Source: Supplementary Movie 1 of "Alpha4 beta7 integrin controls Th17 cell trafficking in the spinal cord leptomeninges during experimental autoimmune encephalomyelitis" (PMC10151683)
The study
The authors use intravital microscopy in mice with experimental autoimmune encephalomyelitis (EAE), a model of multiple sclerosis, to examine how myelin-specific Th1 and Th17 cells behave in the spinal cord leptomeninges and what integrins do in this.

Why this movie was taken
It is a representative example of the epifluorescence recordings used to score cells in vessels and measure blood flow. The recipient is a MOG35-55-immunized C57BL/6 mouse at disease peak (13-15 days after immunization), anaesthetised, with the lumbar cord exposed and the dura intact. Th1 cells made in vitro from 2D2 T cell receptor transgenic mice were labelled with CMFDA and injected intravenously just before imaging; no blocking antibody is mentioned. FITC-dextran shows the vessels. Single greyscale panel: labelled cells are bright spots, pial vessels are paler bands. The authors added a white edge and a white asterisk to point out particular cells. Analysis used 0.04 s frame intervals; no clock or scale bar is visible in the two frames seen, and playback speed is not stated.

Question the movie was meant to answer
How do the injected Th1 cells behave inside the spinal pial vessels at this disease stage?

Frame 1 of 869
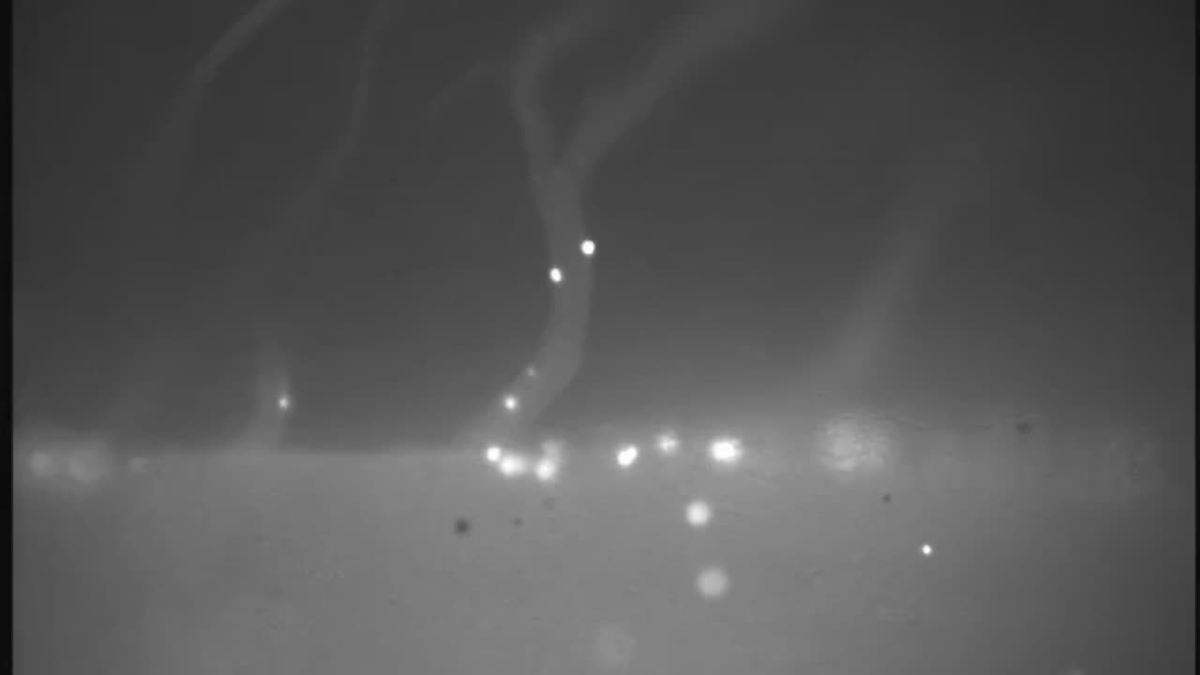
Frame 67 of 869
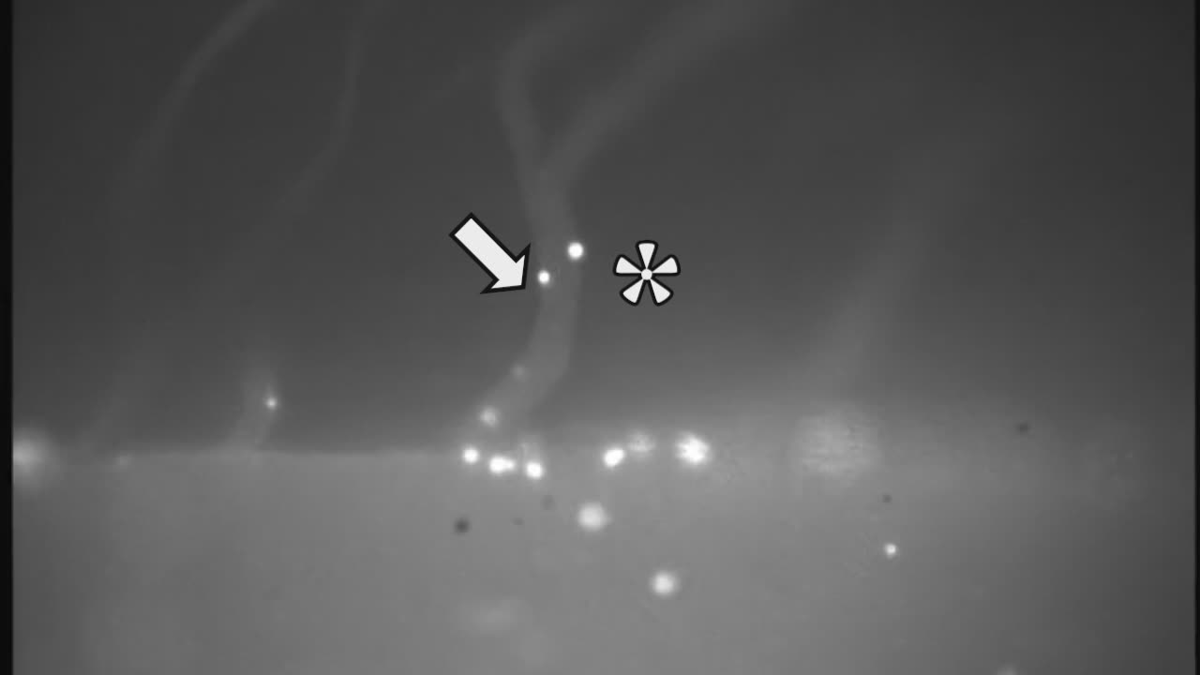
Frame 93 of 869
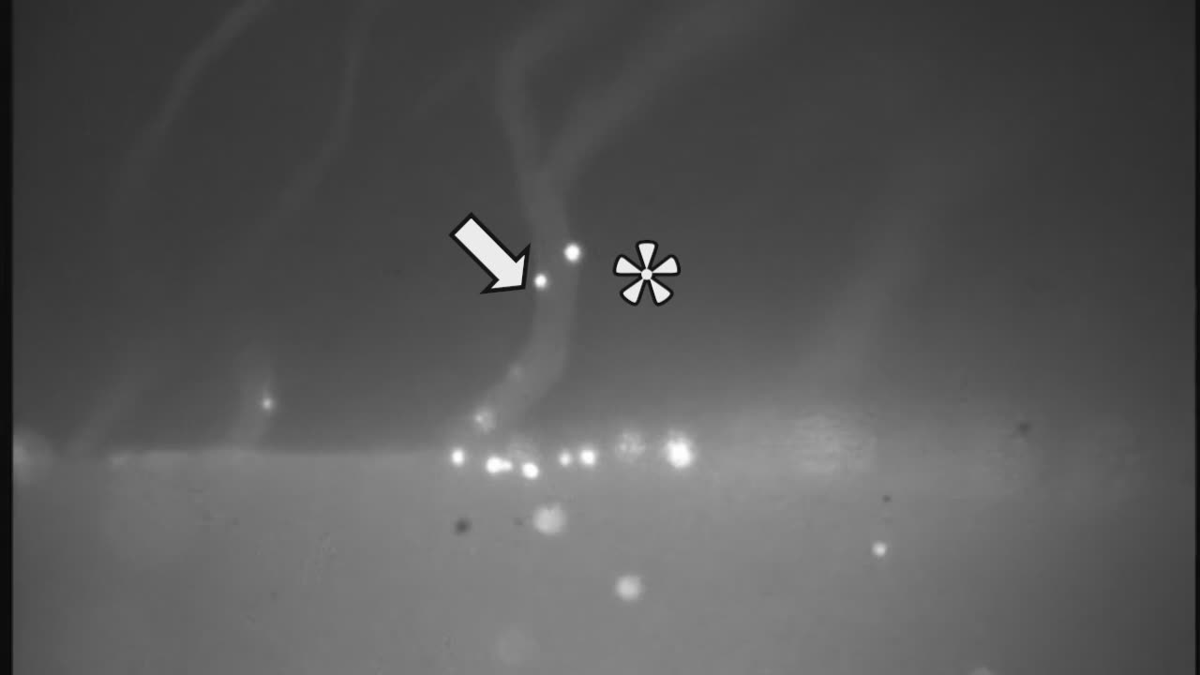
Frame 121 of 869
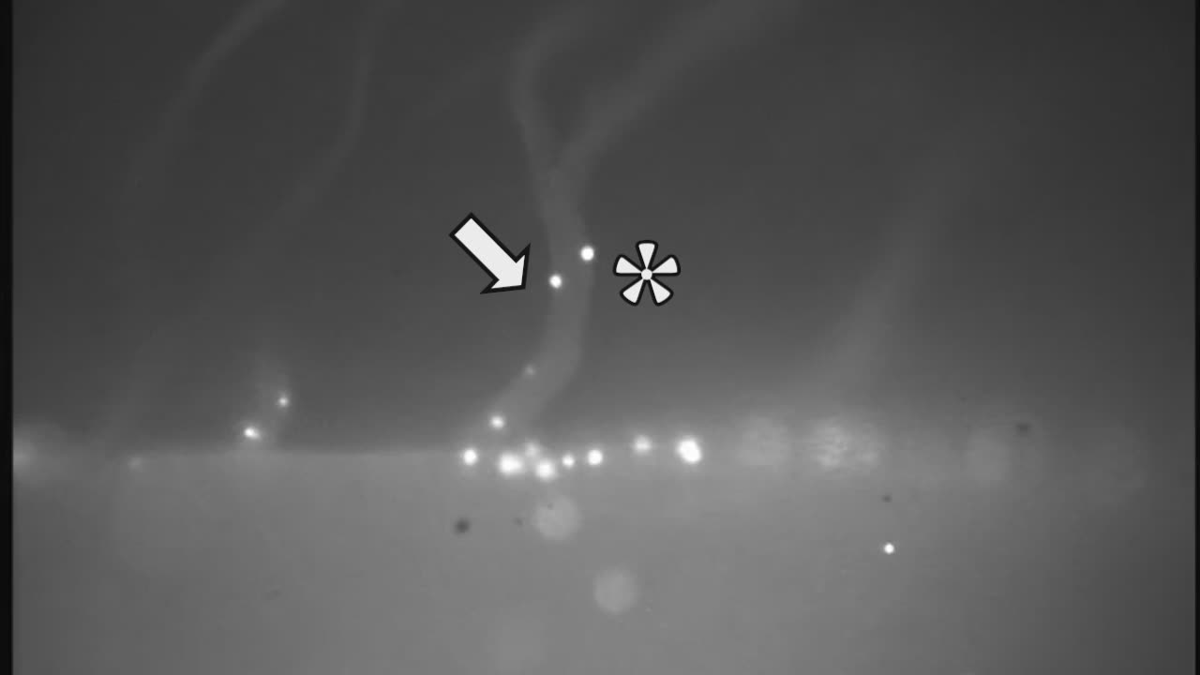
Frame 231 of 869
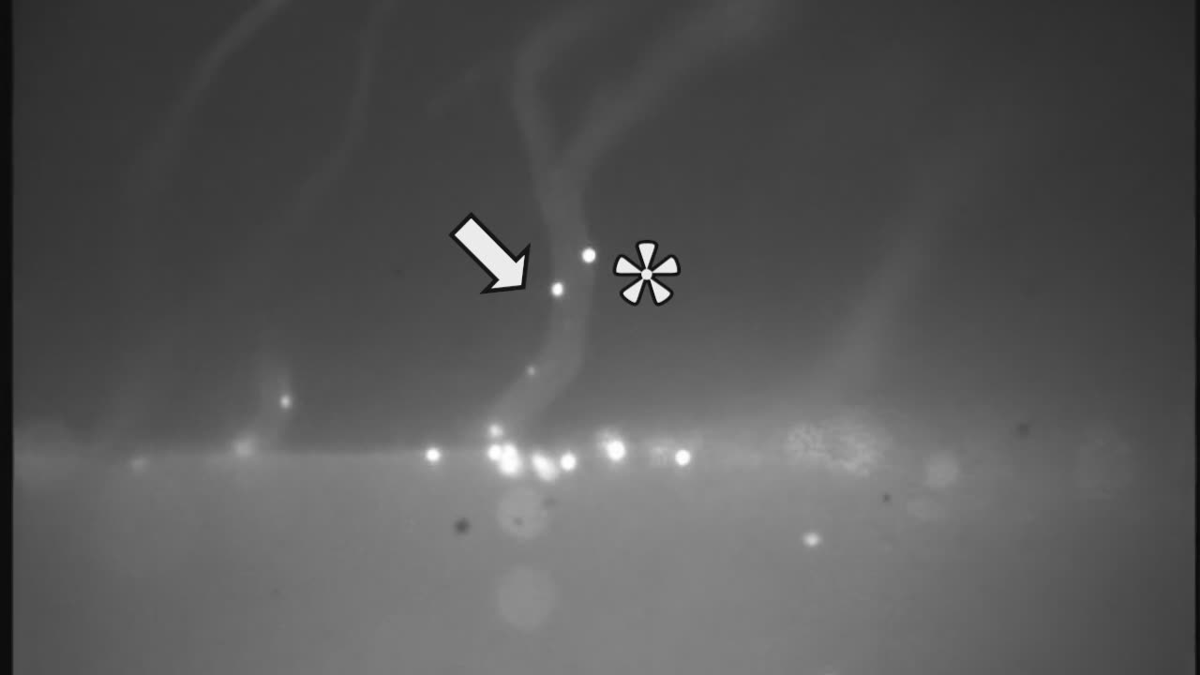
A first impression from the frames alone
Fixed wall addresses stay occupied while neighbouring cells come and go. Seen: after allowing for breathing, a bright spot in the central cluster keeps almost the same position relative to the branch from the first to the last frame. A second position about three to four diameters upstream is occupied for most of the second half, and a third farther upstream also remains occupied. Meanwhile cells around them leave, pass and arrive. Inference: either single cells are firmly arrested there for about 35 s, or the wall has docking spots that exchange occupants. Exchange would indicate local endothelial ligand, shape or flow rather than the T cell alone; overlap hides which is true.

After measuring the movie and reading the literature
T cells parked singly; shared spots unproven
In a spinal vein at the peak of an MS-like disease, one spot on the wall stayed occupied by an injected T cell for the whole recording of about 35 seconds, but the two other suggested spots were single cells slowly creeping, and shared docking spots were neither shown nor ruled out.

Two limits come first. I cannot prove that the cell at the best address is the same one throughout, and my test for shared stopping places would miss weak sharing.

When activated T cells enter an inflamed vein they roll along the wall, and a few stop. The first reader saw three fixed "addresses" on the margin of a spinal vein and asked whether each was one stuck cell or a docking spot that swaps occupants.

I aligned the movie on the side branch to remove breathing, then tracked spots along the margin. A camera speck stayed put while a cell moved with the tissue, so the spots are real. One of three addresses is fixed: x~506 was bright in all 435 decoded frames, and one track holds to frame ~700 within a fraction of a cell width. Four of six visitors crossed it clearly to one side; two of six came within 4 px. At frames ~700-780 the spots merge and saturate. Two cells leave and two remain at the old coordinates, but the joins are ambiguous, so a swap is possible.

The other two are not fixed. The cell at x~555 was one of a pair that had rested upstream until frame 79; it crept to the end. A neighbour at x~545 was a separate cell, present at the same time. The place near x~628 was left by the pair, had a longest gap of 388 frames without a detected spot, and was then occupied by another cell drifting from 636 to 626.

Pauses of different cells were no closer than chance (p 0.36-0.44; 0.12-1.0 in variants). The test found three fully shared sites in over 99% of simulations, but only 17-57% when three pauses shared one site. With six contributing cells, that is no evidence for docking spots and no proof against them.

The best reading, at about 70%, is ordinary arrest and creep of single cells. Positions and tracks are seen; adhesion molecules, neighbour contact and flow are untested. The paper labels this movie as rolling and firm adhesion and plots both rates, without mapping stopping places in the figures and tables examined. The nearest paper I opened already filmed arrest, crawling and detachment of such T cells in cord venules. Re-used sites are known for neutrophils, with T cells left open. The other movie opened shows cells around vessels. Nothing is left as an established novelty; longer recordings with ligand staining would be needed.

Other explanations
1) Wall spots that exchange occupants: ~15%. For: x ~628 was held by a pair and later by another cell; cells lingered at x ~515 and ~508 beside cell 1 (112 and 140 frames); a swap at position 1 is not excluded. Against: the second cell at 628 drifts, one cell crossed 628 in 18 frames and three crossed 555 in 42-54 frames, and there is no excess of close pauses. Low power means this is not excluded.
2) Slowing by contact with an arrested neighbour: ~10% as the main cause, possible as a contribution; 2 of 6 visitors at position 1 lingered over 100 frames. Not tested.
3) Local flow at the branch mouth: ~5%; pauses also occur upstream at x 593, 628 and 697, but flow was not measured.
4) Camera dirt or stuck pixels: rejected; the cell tested at 628 moves with tissue and the speck does not.

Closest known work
Nearest: PMC5387098 (opened, passages): 2D2 T cells arrest (>=20 s), crawl at 8-15 um/min or detach in cervical cord venules in EAE. Same behaviour; differs in method and cord level. Left as new here: nothing established, only one vein's stopping positions.
PMC10151683 (opened): same movie; rolling and arrest rates, no site map.
PMC6456621 (opened, passages): successive neutrophils cross at the same site in cremaster venules; differs in cell, tissue and step.
PMC9827561 (opened, passages): ICAM-1-high endothelium sets neutrophil hotspots; leaves open whether T cells use them.
PMC9715433 (not opened; abstract): T and B cell hotspots in lymph-node venules.

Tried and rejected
A check registration gave no output; replaced in a check. The first asterisk-cell check used a wrong start position and was redone. A residence-time clustering test found no clustering (p 0.85-0.89) but missed its planted control (p 0.75), so it does not count. Identity by brightness was not used: overlapping spots reach 254-255. Tracks were joined by hand, some across 17-21 px jumps; which of the starting pair became which later track is ambiguous (joining 3 to 10 fits better than 3 to 11). The ~35 s length assumes 25 frames/s, supported by a plausible ~1.1 s breath. On that scale the second and third occupants were near their final places for under 30 s. No micrometre scale was available.

